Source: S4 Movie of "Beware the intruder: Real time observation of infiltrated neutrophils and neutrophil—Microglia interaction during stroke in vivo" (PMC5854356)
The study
The authors induce a small cortical stroke in mice by photothrombosis (Rose Bengal dye plus green laser light through a cranial window). About 24 h later they image the living, anaesthetised brain by two-photon microscopy to study neutrophils and microglia.

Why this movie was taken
It is part of the description of neutrophil behaviour in the stroke-affected cortex. The mice are bone marrow chimeras: irradiated hosts given Catchup-IVM marrow, so that neutrophils carry tdTomato (red). Green is FITC-dextran (70 kDa) injected into the blood to show the cerebral capillaries. The host is not stated for this movie; it is probably wild-type C57BL/6, without green microglia. Single panel; scale bar 40 µm. The printed clock runs from 0 to 19 min over 117 frames (roughly 10 s per frame if evenly spaced); the caption instead says 7 frames per minute for 11 min, so the exact timing is unsure. The rainbow bar at lower right is a time colour scale.

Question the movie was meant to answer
How do neutrophils behave in relation to the cortical capillaries after photothrombosis?

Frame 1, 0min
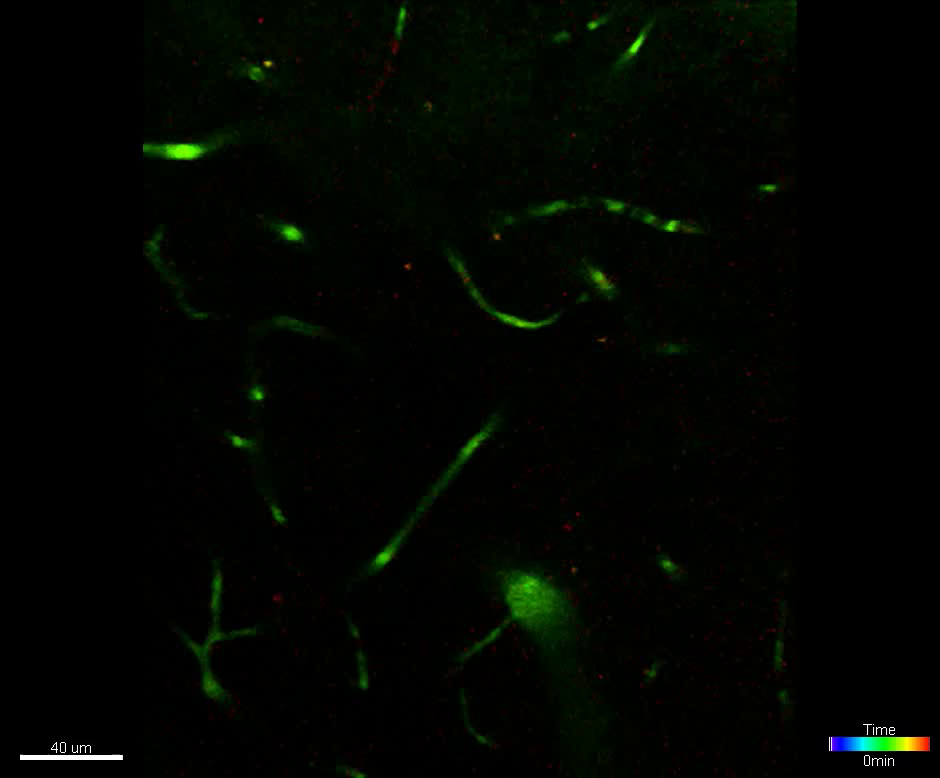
The capillary bed of the stroke-affected cortex carries blood through tubes about 4-6 µm wide here, narrower than a resting neutrophil, so a neutrophil must stretch out to pass and can slow or plug flow. FITC-dextran marks the plasma; at 70 kDa, it stays in the lumen while the blood-brain barrier holds. tdTomato marks neutrophils from the grafted marrow. In other stroke work, neutrophils collect in capillaries and venules of the ischemic territory and then enter the tissue over the first two days (PMC8787127). The movie asks whether they flow through, stick, crawl inside or leave.

For now, many capillaries are open to plasma, and a vessel about 20 µm wide, probably a penetrating arteriole or venule, joins a thin branch. The capillaries look like fragments because the optical section cuts a three-dimensional network. Dye is far brighter in lumens than outside, but a weak haze pitted with small dark gaps lies in the tissue toward the upper edge. It could be leaked dye around cells or tissue autofluorescence, so a minor leak is not excluded. One arching capillary is banded, with dark gaps where blood cells, probably erythrocytes, exclude plasma; one frame cannot tell whether they move.

No neutrophil body is obvious. A faint tdTomato streak continues the line of a capillary at the upper edge, possibly a neutrophil stretched in its lumen. The scattered specks are too small for whole cells, probably noise or autofluorescence.

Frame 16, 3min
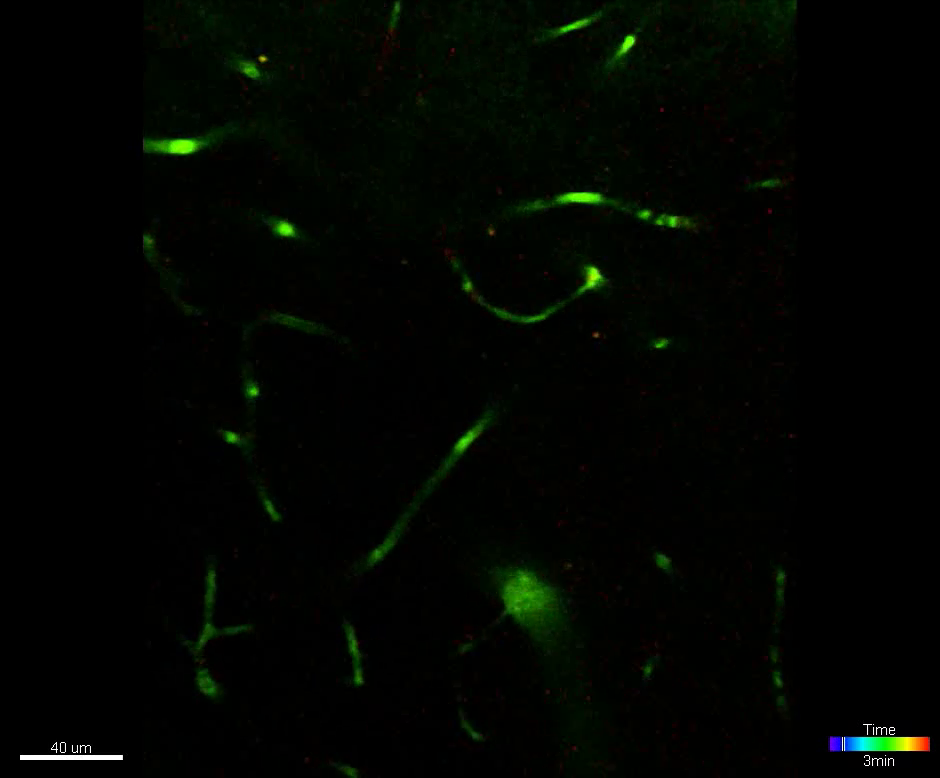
Blood in the arching capillary is nearly, but not fully, stopped, which settles whether its dark bands move. At normal capillary speeds, erythrocytes would cross this segment in well under a second. Here the bands creep as a train away from the crown of the arch, keeping their spacing: about 6 µm in the first 40 s, then slowing to some 2 µm per minute. A bright, cell-free plasma pocket grows at the crown behind them, as if the erythrocytes are packing together downstream. The cause is not visible: a plug outside the section, perhaps a neutrophil or clot, or low driving pressure are all possible.

Stalling is not uniform. The capillary at the far side of the field alternates between continuous and broken plasma, so its cells still shift. The U-shaped capillary now visibly joins its bright junction, though a slight focus change could reveal this. A bead of plasma in its limb creeps about 4 µm toward the floor.

The tdTomato streak at the upper edge stays within its capillary line, fitting a held neutrophil, but remains too faint to confirm. In the U, weak tdTomato lies just beyond the plasma bead, and a second patch appears late at the limb's dim upper end, possibly a cell entering. No neutrophil is seen leaving a vessel.

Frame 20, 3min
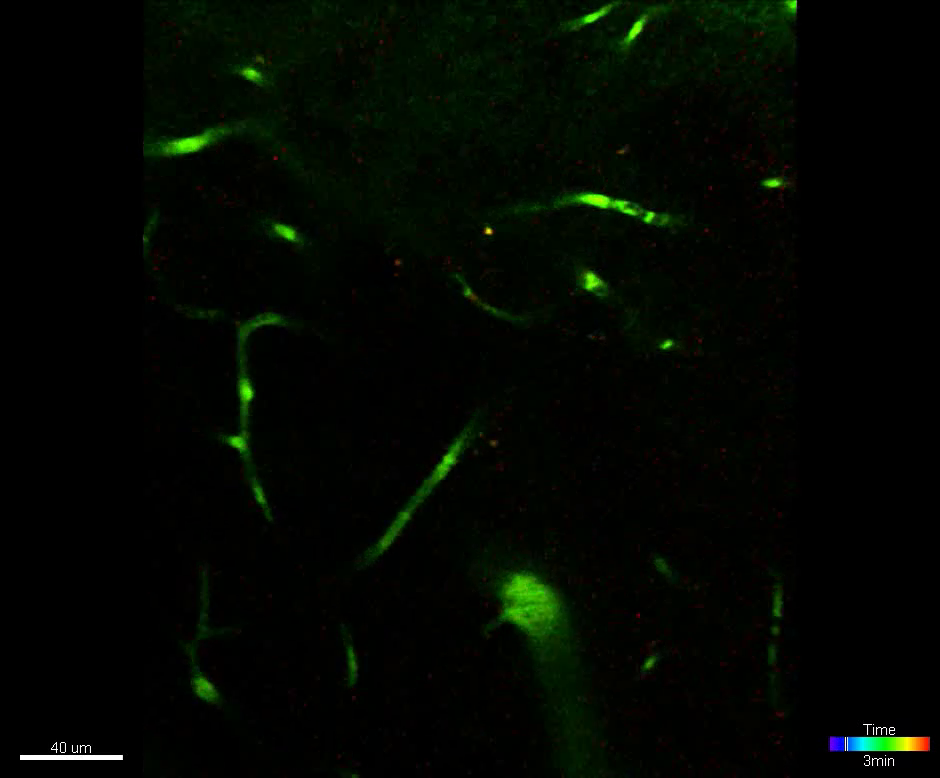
Blood keeps moving in the large vessel while the arching capillary stays nearly stalled. The wide lumen is crossed by fine streaks, as expected when erythrocytes pass during each scan line, so driving pressure probably persists here and a local obstruction in the arch becomes somewhat more likely. Once the drift of the tissue is allowed for, the arch's bands still creep away from the crown, by only a few micrometres, and its plasma pocket persists.

The optical section changes depth at the end of the interval, and that explains much of the rest: the floor of the U fades while the branched capillary fills in along its length, and distant vessels change together. The U's link to its junction therefore probably came and went with focus, not flow.

The tdTomato streak at the upper edge disappears with its capillary, so it cannot be scored as a neutrophil leaving. Two tdTomato traces remain in the U-shaped capillary, one at the limb's upper end and one just ahead of the plasma bead. They could be two neutrophils, and as the bead has moved another 2 µm or so toward the floor, the column in the limb is creeping rather than fixed. No crossing into tissue is seen.

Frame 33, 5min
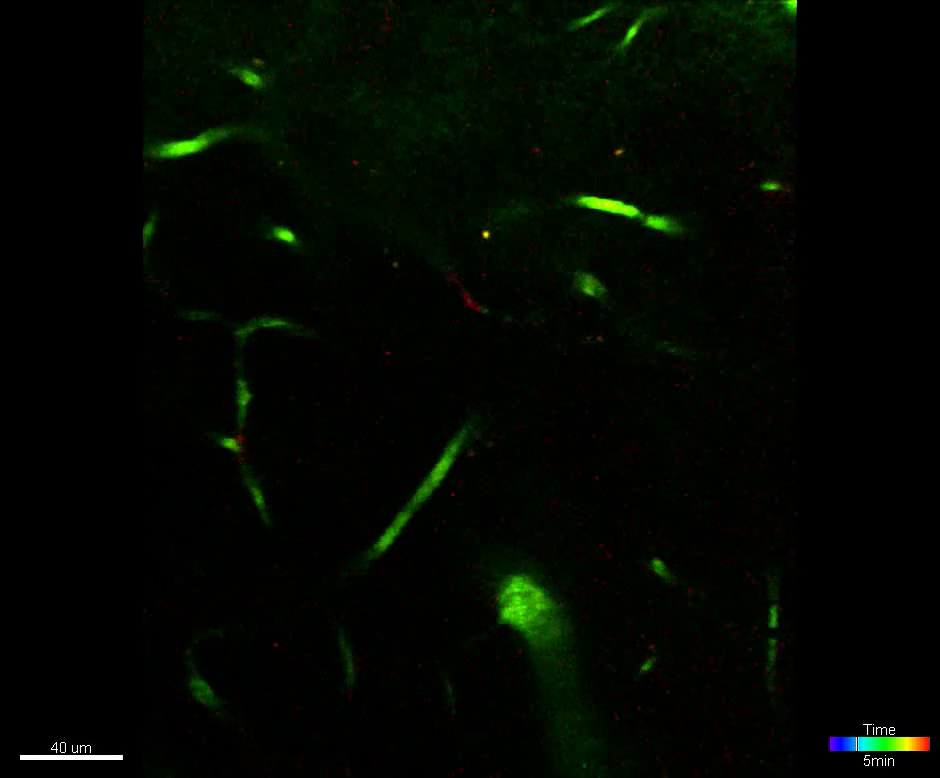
A neutrophil now occupies the upper limb of the U-shaped capillary, which supports the earlier suspicion about the trace at its upper end. Its tdTomato signal consolidates into a body about 15-20 µm long and 4 µm wide, roughly a neutrophil's volume squeezed into a tube, and takes the place of FITC-dextran. Its lower end advances about 10 µm in a minute and a half, near 6 µm/min, far slower than blood flow. The plasma beads and the dark gap just ahead of it move down the limb at the same pace, so cell and column travel as one file. A crawling neutrophil that fills the tube would push plasma like a piston; weak flow carrying everything fits equally well. The second trace ahead of it is no longer seen, perhaps because the floor is out of the section.

A second neutrophil body appears late at the side branch of the branched capillary, then lies along the main channel at the junction within about 20 s, interrupting the plasma there. It probably entered from the branch.

In the arching capillary, the packed erythrocytes give way to a plasma column with one dark gap that shifts along it. Flow is slow rather than stopped; an obstruction upstream might be holding back cells while plasma passes. All the neutrophils seen remain in line with their vessels.

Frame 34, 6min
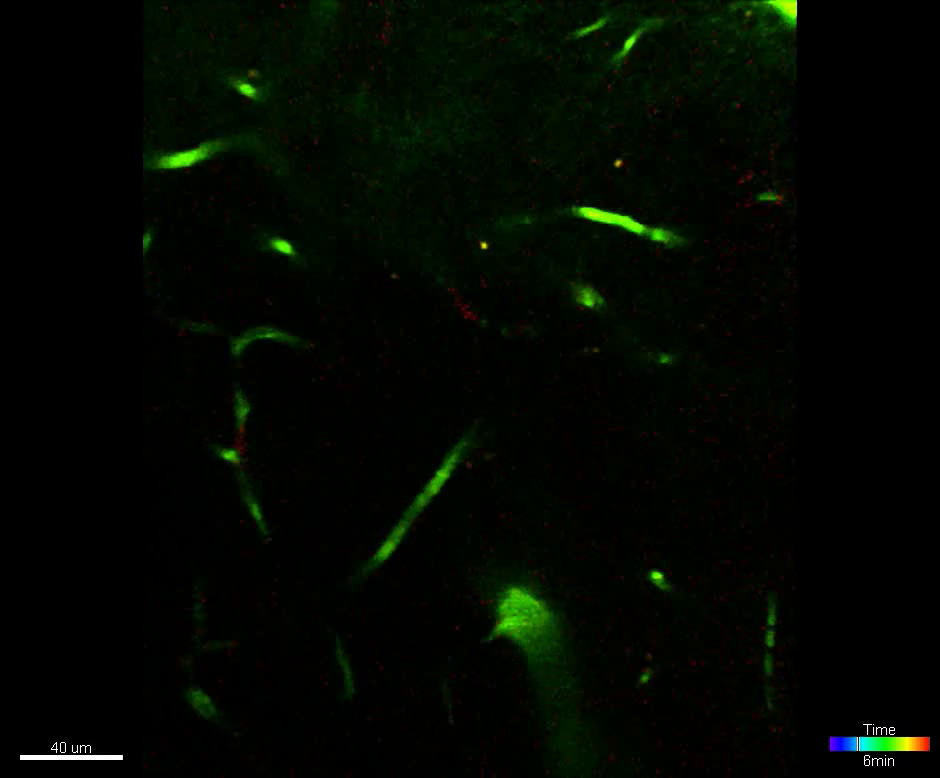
The two neutrophils remain in their capillaries, far slower than any normal flow. The one in the U-shaped vessel moves less than about a micrometre relative to neighbouring tissue once the roughly 4 µm shift of the whole field is allowed for. At its recent pace of near 6 µm/min, one step of 10 s would shift it only about 1 µm, so this cannot show whether it has paused. Its tdTomato looks fainter and broken up, but the depth of section changed too, so this need not mean it is leaving or dying.

The neutrophil at the junction has probably advanced about 5 µm along the main channel, past the mouth of the side branch, where plasma now reaches the junction. Slow flow could push it, or it could be crawling.

In the arching capillary the dark gap has gone and plasma is nearly continuous, so the remaining blood cell has probably moved on. Diffuse tdTomato beside a short capillary at the far side might be a third neutrophil, but is too scattered to place inside or outside it.

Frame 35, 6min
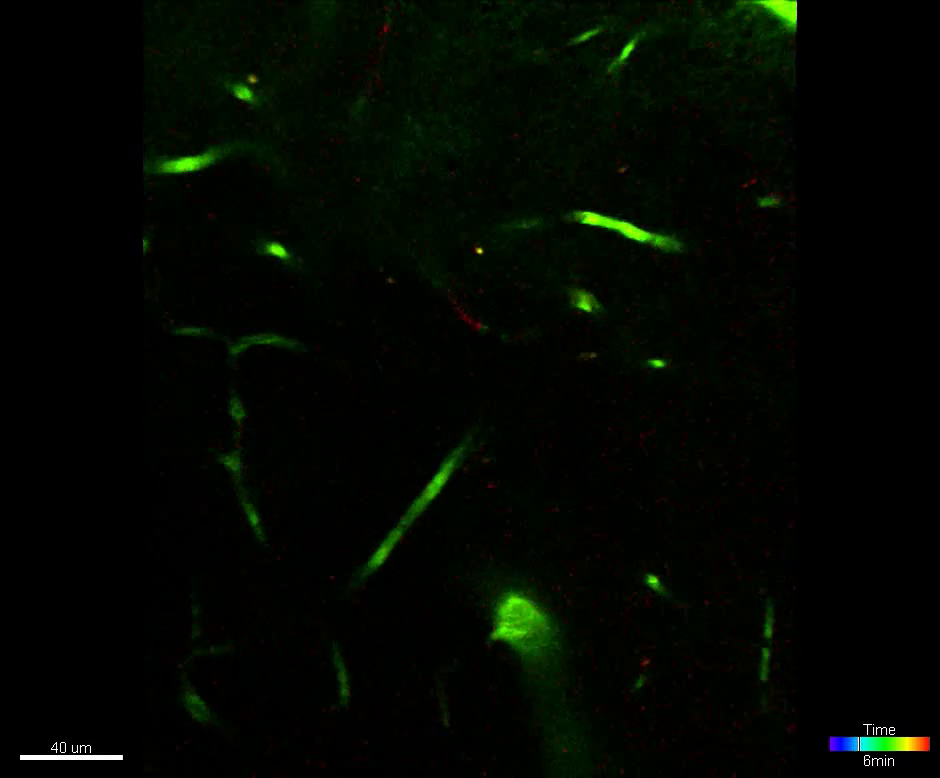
The neutrophil in the U-shaped capillary is stretched inside its vessel into a body about 15-18 µm long. Allowing for the movement of the whole field, its lower end has gone about 1 µm further along, and the plasma just ahead of it has moved by the same amount. That is what continued slow creep would give in 10 s, though a change in the depth of section could also explain so small a step. Its recovered tdTomato signal fits the earlier suspicion that its broken look came from focus.

The neutrophil at the junction has nearly lost its tdTomato signal, and plasma is more continuous around the side branch. It may have been carried on or dropped out of the section; no exit is visible, and a dim stretch remains in the main channel.

The tdTomato streak at the upper edge is back on its capillary line, so its earlier disappearance probably was not a departure. In the vertical capillary at the far side, plasma gaps have rearranged, so blood cells there still move. No neutrophil is seen crossing into tissue.

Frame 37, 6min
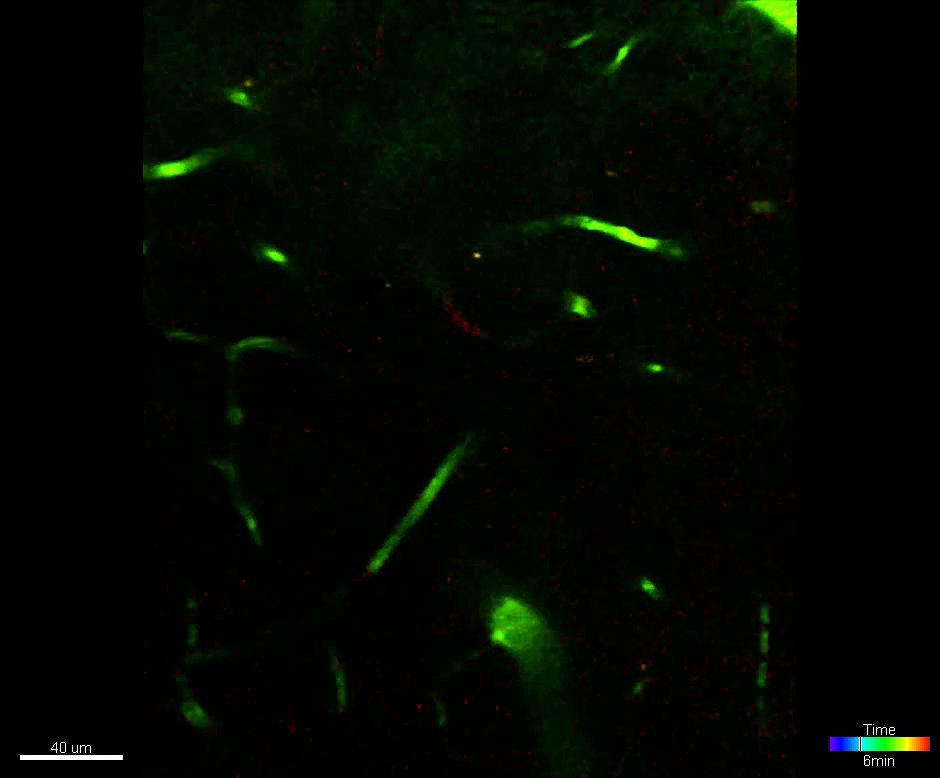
A third neutrophil has probably reached the lower end of the straight diagonal capillary. Plasma there used to fade out gradually. Within the last step, roughly 10 s, it comes to end abruptly about 10-15 µm short, and faint tdTomato lies at the cut end, in line with the lumen. A neutrophil filling the tube would displace FITC-dextran in just this way. The depth of section changed at the same time, however, and the tdTomato is weak, so the cell needs to persist before we can call it lodged or passing.

The neutrophil in the U-shaped capillary and the plasma bead ahead of it shift together by only a micrometre or so beyond the tissue movement. Over 20 s that is compatible with the slow creep of the previous minutes, perhaps a little slower, and does not show a cell fixed in place. In the vertical capillary at the far side, the plasma breaks into more short segments, so blood cells are still rearranging there. Stalling therefore remains local to particular capillaries, and no neutrophil is seen leaving a vessel.

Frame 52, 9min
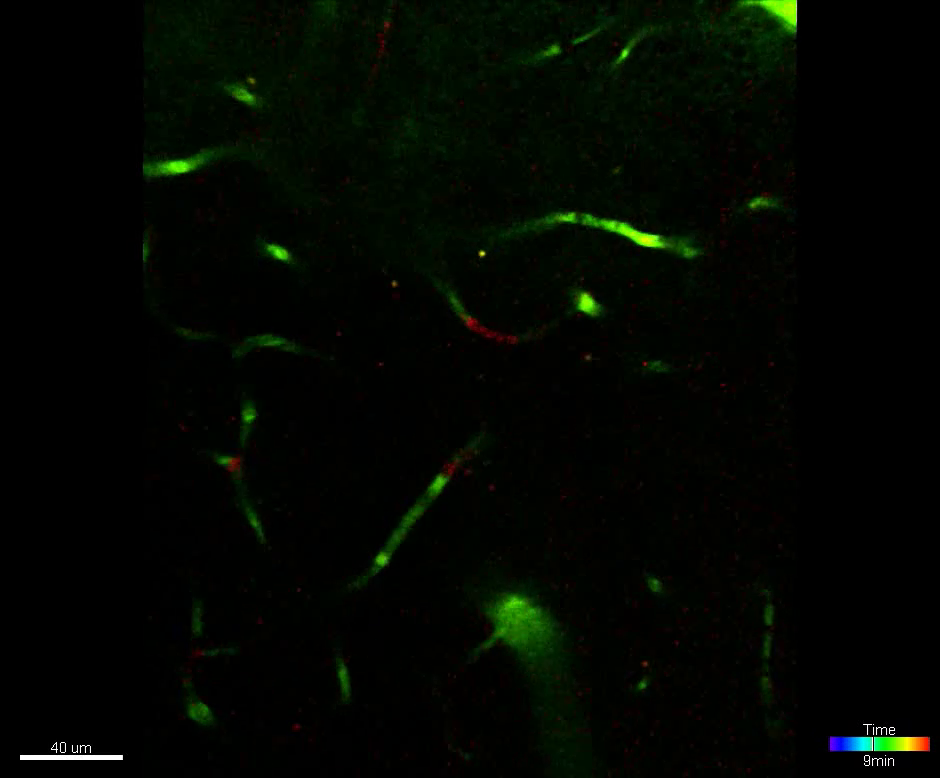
The third neutrophil is now confirmed, ascending the diagonal capillary. Its tdTomato-filled gap in the plasma travels about 60 µm in a little over two minutes, nearly pausing partway and then moving faster, and FITC-dextran refills the lumen behind it. By the end it lies at the upper end without having left. An average near 25 µm/min is thousands of times slower than normal capillary flow. It could be crawling or squeezing along under weak pressure; the uneven pace fits either.

The neutrophil in the U-shaped capillary creeps on at about 5 µm/min, reaching the floor of the U some 12 µm further along, with plasma opening behind it.

In the small branched capillary, dim tdTomato near the junction interrupts the plasma for most of the interval, probably a neutrophil held there. A far brighter streak fills the limb above for a single frame, so another neutrophil probably sweeps through within about 10 s. Another occupies the junction of the larger branched capillary, where plasma had been continuous, probably a new arrival.

In the arching capillary, two dark gaps slide quickly past, and then a dark body settles just beyond the crown. It carries no tdTomato, so it may be erythrocytes, platelets or an unlabelled leukocyte. All the neutrophils stay in line with lumens.

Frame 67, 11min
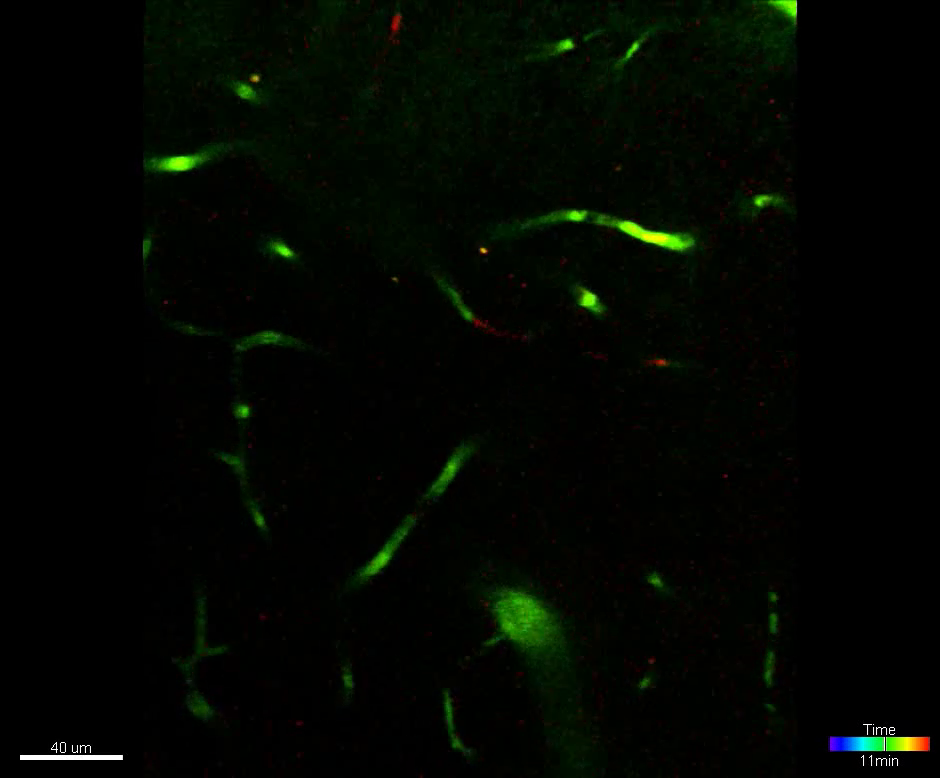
The neutrophil in the diagonal capillary reverses: its tdTomato-marked gap descends about 35 µm in roughly a minute and nears the lower end. Within the next 10 s a gap stands near the upper end instead, then drifts down some 20 µm and slows. A single cell would have had to jump back about 35 µm in one step, so a second neutrophil entering from above as the first leaves below is the simpler reading. The direction of travel has turned since the first ascent, which favours a change of weak pressure, though crawling could also reverse.

Another neutrophil arrives in the short capillary beyond the U within about 20 s, replaces its bright plasma, and stays for over a minute, suggesting it has lodged. The U's neutrophil almost stops, gaining only about 3 µm; its fading probably reflects depth, since the U's floor dims too. The upper-edge streak resolves into a compact body with a thin tail, supporting a held neutrophil.

At the larger branched capillary's junction, the neutrophil is gone within about 20 s and plasma refills; another shows at the side branch for one frame near the end, so visits there are brief. In the small branched capillary the dim cell near the junction slips toward the vessel's wider end and clears. The arch's dark body stays put. No neutrophil is seen crossing into tissue.

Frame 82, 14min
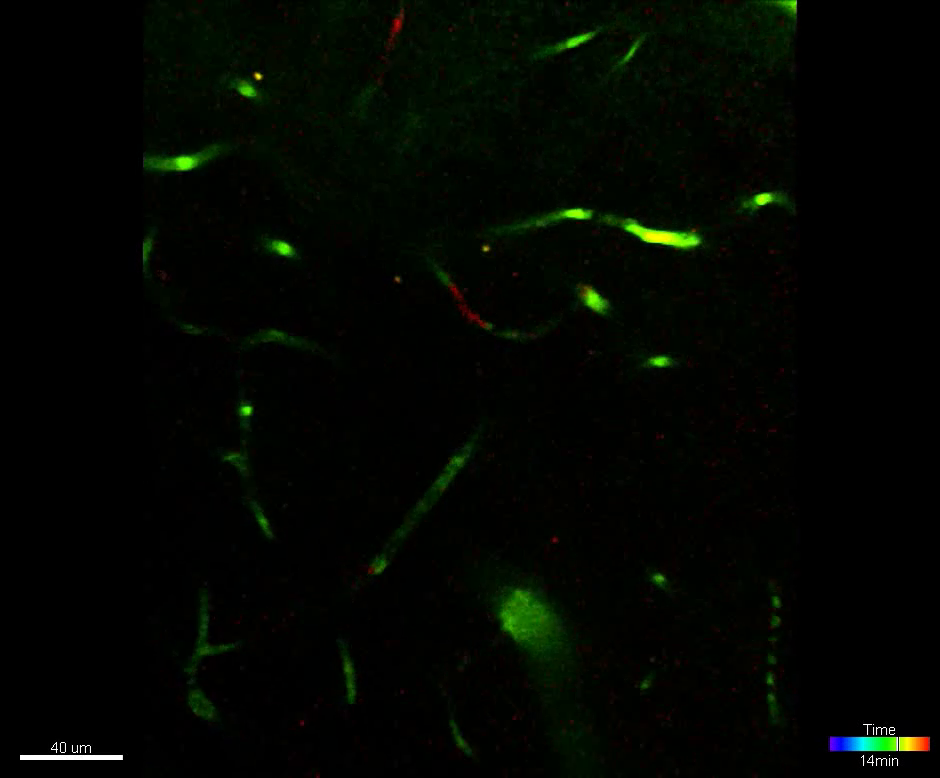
The neutrophil in the U-shaped capillary holds the floor of the U for about a minute and a half, then reverses. Within about a minute its whole tdTomato body, still stretched along the lumen, moves roughly 14 µm back up the limb, well beyond the tissue shift. The dark gap and FITC-dextran follow it along the floor at its pace, again as one file. Weak backward flow fits well, but a crawling cell that fills the tube could draw the plasma after it.

Two tdTomato-marked gaps now occupy the diagonal capillary at once: one lingers midway while another enters from the upper end, and both then move down. This shows directly that neutrophils follow one another through it. Both clear in a single step of about 10 s and plasma becomes continuous. Faint tdTomato briefly marks the lower end later, possibly one of them or another cell.

In the short capillary beyond the U, plasma replaces the neutrophil after about three minutes, so it was a stay rather than lasting lodging. This clearance, the clearing of the diagonal capillary and the start of the U's reversal all fall within about half a minute, which hints at a shared pressure shift without proving one.

The upper-edge neutrophil and the arch's dark body remain held. No neutrophil is seen crossing into tissue.

